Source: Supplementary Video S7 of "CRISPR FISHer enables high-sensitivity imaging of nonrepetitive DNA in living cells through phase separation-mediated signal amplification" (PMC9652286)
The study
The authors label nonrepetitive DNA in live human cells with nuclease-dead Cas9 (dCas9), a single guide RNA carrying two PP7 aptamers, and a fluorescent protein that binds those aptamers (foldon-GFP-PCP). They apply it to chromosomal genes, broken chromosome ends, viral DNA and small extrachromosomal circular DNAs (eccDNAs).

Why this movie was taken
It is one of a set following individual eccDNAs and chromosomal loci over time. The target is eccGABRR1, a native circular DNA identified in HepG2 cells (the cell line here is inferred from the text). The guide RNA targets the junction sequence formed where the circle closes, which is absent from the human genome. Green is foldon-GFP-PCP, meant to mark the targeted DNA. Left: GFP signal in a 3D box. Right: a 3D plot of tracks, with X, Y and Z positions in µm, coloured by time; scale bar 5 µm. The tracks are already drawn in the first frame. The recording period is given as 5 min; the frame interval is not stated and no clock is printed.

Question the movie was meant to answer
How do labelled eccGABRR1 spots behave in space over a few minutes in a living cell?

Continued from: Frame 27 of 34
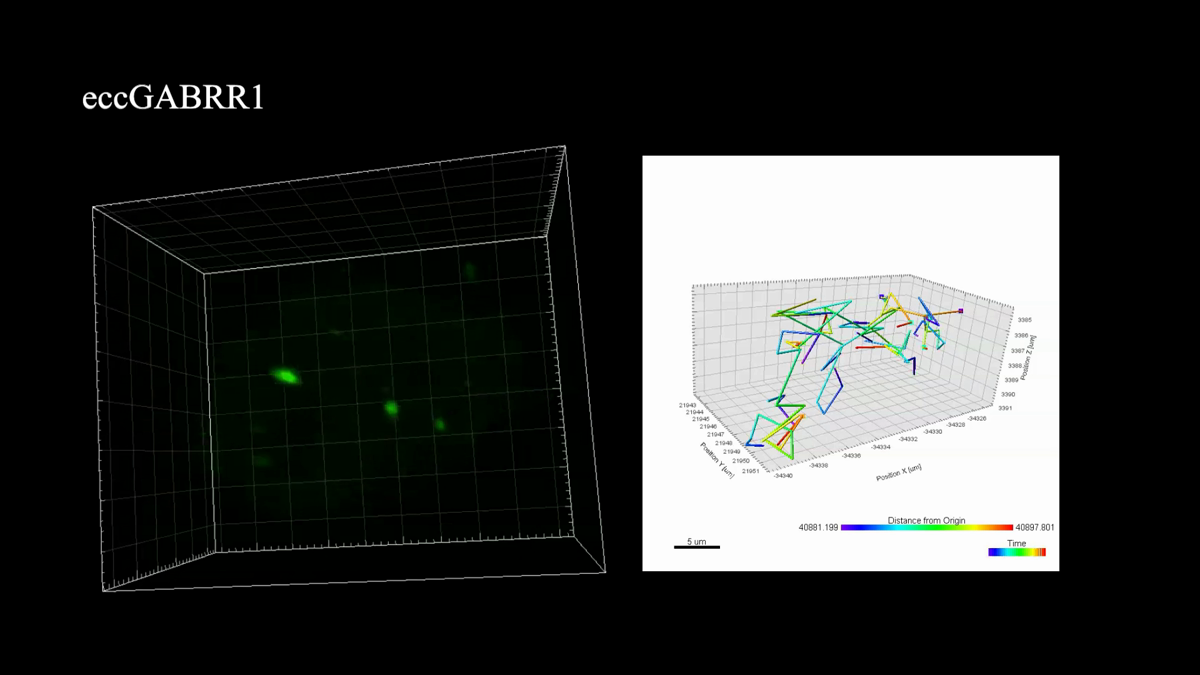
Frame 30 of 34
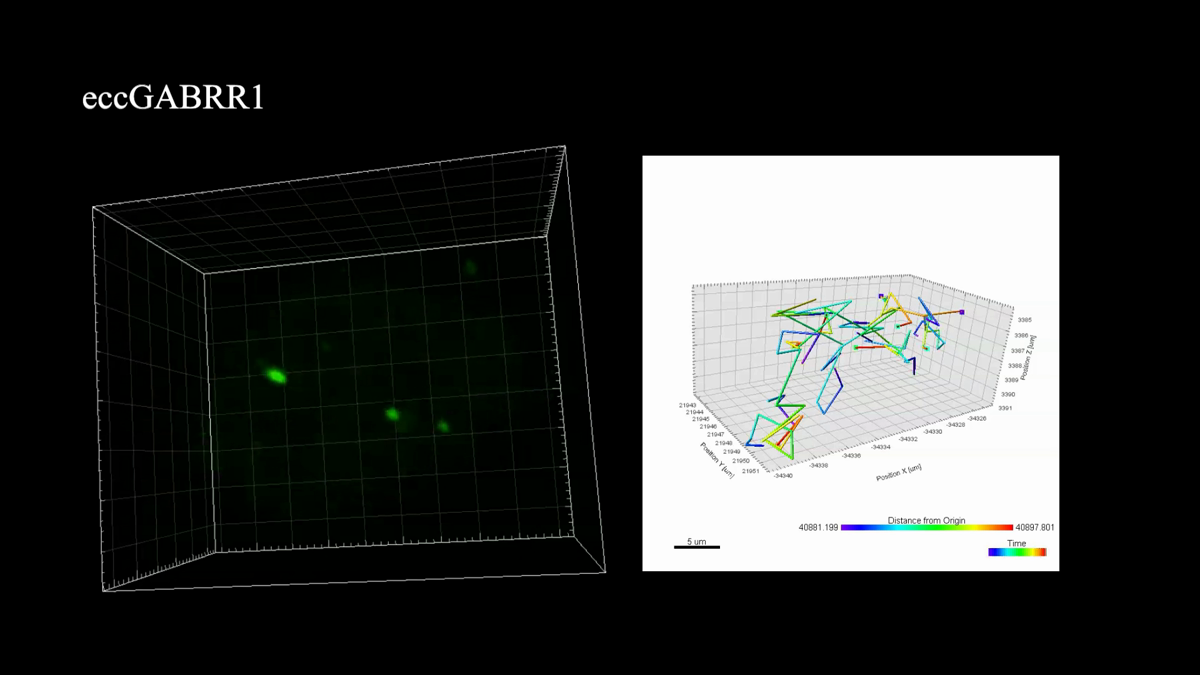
The largest assembly has turned back again, stepping outward by about half its length after its inward move. A second reversal suits random motion within a limited chromatin pocket better than directed travel. The lower focus shifts by about half its length and the opposite one by less, both still probably caged or bound, and a faint far-side focus shifts slightly the other way, so the nucleus is not simply drifting.

Near the nuclear edge, both dim foci have almost disappeared, leaving a barely visible trace. Bleaching has been building throughout: the reporter haze and the largest focus have each lost about half their signal since the start. Gradual fading probably helps push such dim foci below detection, while leaving the well-detected depth would explain why they went so quickly.

A diffuse patch now lies beside the lower focus, perhaps a second assembly at another depth, while the faint spot inward of it is no longer visible. The largest focus again has a weak outward extension, so I discounted a loose cluster or nearby companion too readily, although motion blur still fits.

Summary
In this living cell, probably HepG2, a guide RNA brings dCas9 to the eccGABRR1 junction and its PP7 aptamers recruit foldon-GFP-PCP. Foldon trimers probably build the assemblies seen as foci above a faint, probably nuclear, haze; a review attributes the amplification to phase separation (PMC12321992). The 34 frames hold only 11 distinct time points, each repeated about three times. If these evenly span 5 min, they are about 30 s apart, so all times are estimates.

About ten foci were present at the start. By about 0.5 min (frame 3) they were moving independently. Several then alternated between lingering and travelling: the largest lingered around frame 9 (1.5 min), jumped by frame 12 (2 min), stayed nearly in place through frame 21 (3.5 min), then moved away at frame 24 (4 min) and reversed at frames 27 and 30. The opposite focus stayed within about its own length or a little more. Foci near the presumed nuclear edge shifted, vanished or were replaced.

By frame 30 (about 5 min), three main foci remained. The haze and the largest focus each faded steadily by about half, so bleaching probably contributes to late losses, while abrupt disappearances fit depth changes better.

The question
Labelled spots move independently and unequally, with irregular steps, pauses and reversals. Frames 3 and 12 show relative displacement, frames 15–21 confinement of the largest focus, frame 24 release, and frames 27 and 30 reversals. Random motion through chromatin, interrupted by caging or transient binding, fits best.

Many drawn tracks span several micrometres, but some long, straight segments may join different spots across the roughly 30 s gaps. Disappearing foci, the coarse interval and one fixed view prevent a firm diffusion coefficient or identity for every spot. This movie contains no chromosomal locus, but the companion Video S6 shows a chromosome 13 locus whose tracks each stay within roughly a micrometre. That supports greater freedom here, although cell, label and interval differ. In Video S8, the brightest eccPRKCB foci mostly stay near their starting places, so being circular does not by itself guarantee roaming. Nothing in this movie independently shows that each focus contains eccDNA.

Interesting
First, mobility differs between foci in one cell: the opposite focus stays nearly in place while the largest travels. Another labelling method also found confined and intermittently hopping eccDNA spots within one HepG2 cell, over seconds and far shorter distances (PMC12786294). Some circles might bind chromatin while others roam. I am moderately sure of the difference, not its cause. Faster tracking with a chromatin marker and a chromosomal locus in the same cell, plus a no-target guide, would test it.

Second, one focus is persistently larger and sometimes drawn out (frames 24 and 30). It could be clustered circles, an oversized reporter assembly or a DNA-free aggregate. I am sure of the size, unsure of the meaning. Junction-specific DNA FISH in the same cell, with super-resolution imaging, could separate these.

Third, two possible encounters read differently. Between frames 3 and 6, the central focus vanished as the lower one doubled in signal, to about the sum of both, so overlap or clustering is possible. At frame 24, the lower focus landed beside a faint stationary one without gaining signal, and a faint spot stayed visible next to it through frame 27, which argues against merging. My confidence in either is low, because depth changes could mimic them. Two-colour labelling of circles and faster volumetric imaging would show whether assemblies meet and remain together.

